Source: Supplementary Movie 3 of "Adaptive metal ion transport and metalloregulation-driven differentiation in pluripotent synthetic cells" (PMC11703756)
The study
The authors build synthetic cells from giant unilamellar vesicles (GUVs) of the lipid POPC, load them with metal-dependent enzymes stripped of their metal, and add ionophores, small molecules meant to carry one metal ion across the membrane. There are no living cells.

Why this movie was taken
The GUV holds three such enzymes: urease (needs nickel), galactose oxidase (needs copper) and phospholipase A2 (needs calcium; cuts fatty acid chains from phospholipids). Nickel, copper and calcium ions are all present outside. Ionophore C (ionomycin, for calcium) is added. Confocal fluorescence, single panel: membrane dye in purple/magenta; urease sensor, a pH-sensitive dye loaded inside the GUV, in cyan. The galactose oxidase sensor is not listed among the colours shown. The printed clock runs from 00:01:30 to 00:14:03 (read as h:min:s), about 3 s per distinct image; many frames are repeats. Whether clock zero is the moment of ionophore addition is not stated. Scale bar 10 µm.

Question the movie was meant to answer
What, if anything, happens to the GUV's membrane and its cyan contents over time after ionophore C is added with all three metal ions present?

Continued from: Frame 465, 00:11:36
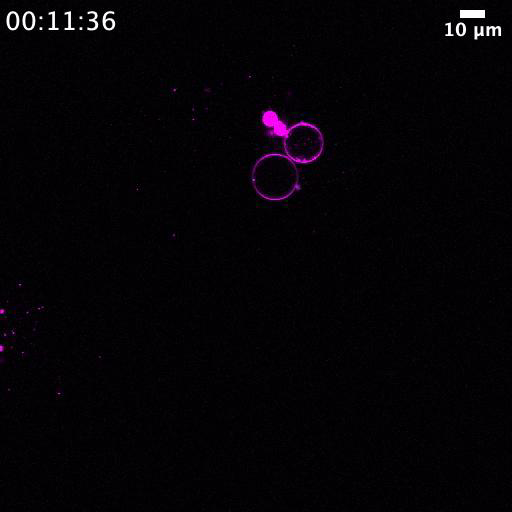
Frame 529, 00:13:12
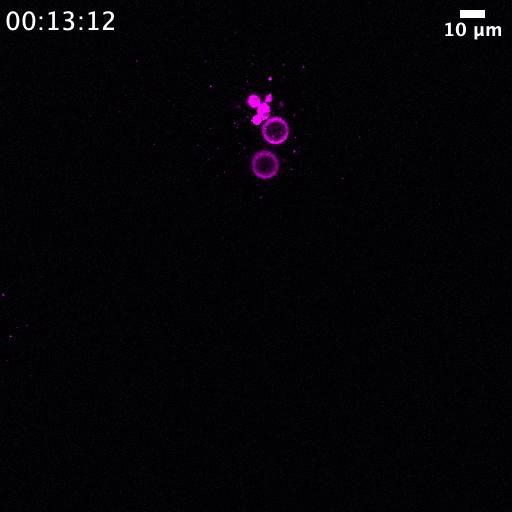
Both synthetic cells keep being consumed, with phospholipase A2 lipid cutting still the best explanation. The main body narrows from about 18 to 11 µm and its partner from about 15.5 to 11 µm, without a visible burst. The main body's diameter falls faster than before, yet its estimated area loss per second is about the same, as expected if a fixed pool of active enzyme sets the pace. Its contour blurs and its interior hazes from 12:42, so the last part of its shrinkage may be overstated by leaving the equator; the partner stays sharper until near the end.

The two separate gradually to a gap of about 3 µm, so any remaining link is at most an unresolved tether.

The attached lipid cluster gains rounded members, and dye-positive particles surround the pair. These may be shed membrane or insoluble lipid products, but drifting debris could contribute. A ring about 3 µm wide is briefly in focus beside the partner at 12:06, though its origin isn't seen. With the lumens already dark, urease remains untestable.

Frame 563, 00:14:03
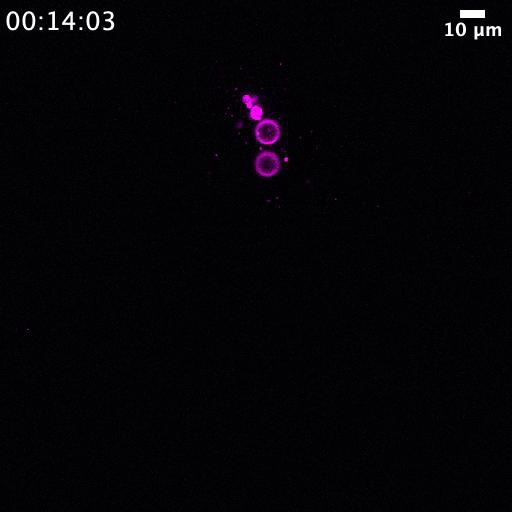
The synthetic cells are still present at the end of this interval, with neither seen to burst, and their shrinkage is slowing. The better-focused partner falls only from about 11 to 10 µm. Enzyme escaping through the leaky membrane or accumulating products could explain this. The main body appears to narrow from 11 to about 9 µm and blurs, then regains about 10 µm as its rim reappears. Regrowth is unlikely, so it probably left and re-entered the focal plane. Its steady area loss is therefore reliable only while the rim was sharp, up to about 00:12:36, and it too has levelled off near 10 µm.

Specks line the partner's inner face around 00:13:21–00:13:36 and later thin out. The lipid cluster rearranges and loses visible members; lipid turnover or focus could cause either.

Together the two retain roughly a fifth of the original GUV's membrane area. This supports ionomycin-delivered calcium activating phospholipase A2, though a control without ionophore is needed. In the paper's movie of phospholipase A2 alone, several GUVs hold their size for many minutes and then collapse abruptly into debris, so gradual shrinkage is not the only outcome. Urease is not cleanly silent here: the sensor rose by half early on, which proton export by ionomycin can explain but which urease could also cause. Galactose oxidase isn't reported, and leaky membranes could later admit any of the metals.

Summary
The synthetic cell carries its own demolition enzyme. Ionomycin should bring calcium in, activating phospholipase A2 to cut POPC into lysolipid and fatty acid, while urease should stay idle without nickel. The recording, which starts at 00:00, first shows a still, round, 31 µm GUV with a level sensor signal. At about 01:21–01:30 it was jolted and lipid debris arrived, which would fit ionophore addition.

The lumen then responded in three phases. Sensor signal rose by about half between 01:30 and 02:03, probably because ionomycin exports two protons per calcium ion (PMC5487341). It then fell smoothly, dropping below its starting level by about 04:42 and reaching about 40% of its peak by 08:06. From about 08:42 it collapsed, faster in the smaller lobe than in the main body, to near background by 10:00.

The membrane was slack until it snapped round at 06:33. A sensor-filled lobe came into view on its flank from 07:00, giving two joined compartments that later parted. Both shrank while staying round, from 26 and 20 µm at 09:00 to about 10 µm each at 14:03. Leaky pores plus progressive lipid removal by phospholipase A2 explain this best.

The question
The membrane shrinks and the cyan contents brighten, fade and are lost. The frames at 01:30, 02:03, 08:06 and 14:03 show it: a filled GUV, a brighter one, two dimmer lobes, then two small, dark rings holding roughly a fifth of the original area. After 14:03 the rings stay near 10 µm for a time; by 18:30 only haze and specks remain, though loss of focus may contribute.

The movie answers clearly what happens, but only partly why. Sustained shrinkage fits calcium-activated phospholipase A2, but calcium entry and lipid cutting aren't imaged, and no control without ionophore, calcium or enzyme is shown here. In the paper's urease movie the sensor brightens after nickel ionophore with urea, so the early rise here points to alkalinisation. That alone cannot tell proton export from stray urease activity. Galactose oxidase isn't reported, so selectivity among all three enzymes isn't tested here.

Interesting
1. The sensor reports ion exchange before damage. A rise over 30 s at constant size, then a fall below the starting level, fits calcium–proton exchange followed by fatty acid release. Slow leakage could explain the fall; bleaching is unlikely, since the signal was flat beforehand. Confidence is moderate for the rise, low for the cause of the fall. Test with an enclosed calcium indicator, a pH-insensitive dye, and GUVs lacking phospholipase or urease.

2. The lobe gains over twice the area the main body loses, and the pair ends with about 15–20% more area than the original sphere at similar volume. It may have budded out of plane when the GUV snapped round, or been a preformed partner. Budding need not mean phospholipase: the paper's nickel–urease GUV also becomes two-lobed. Confidence is low. Test with fast three-dimensional imaging and inactive enzyme.

3. The lobes begin to lose sensor together but at different rates, then shrink while staying round. The main body loses area at a nearly constant 6–8 µm² per second from 10:00 to 12:36, as a fixed pool of active enzyme would. In the paper's phospholipase-only movie GUVs instead collapse abruptly, so pores that reseal may decide which course is taken. Confidence is moderate for separate lumens, lower for resealing. Test by bleaching one lobe, and with inert dyes of several sizes inside and outside.

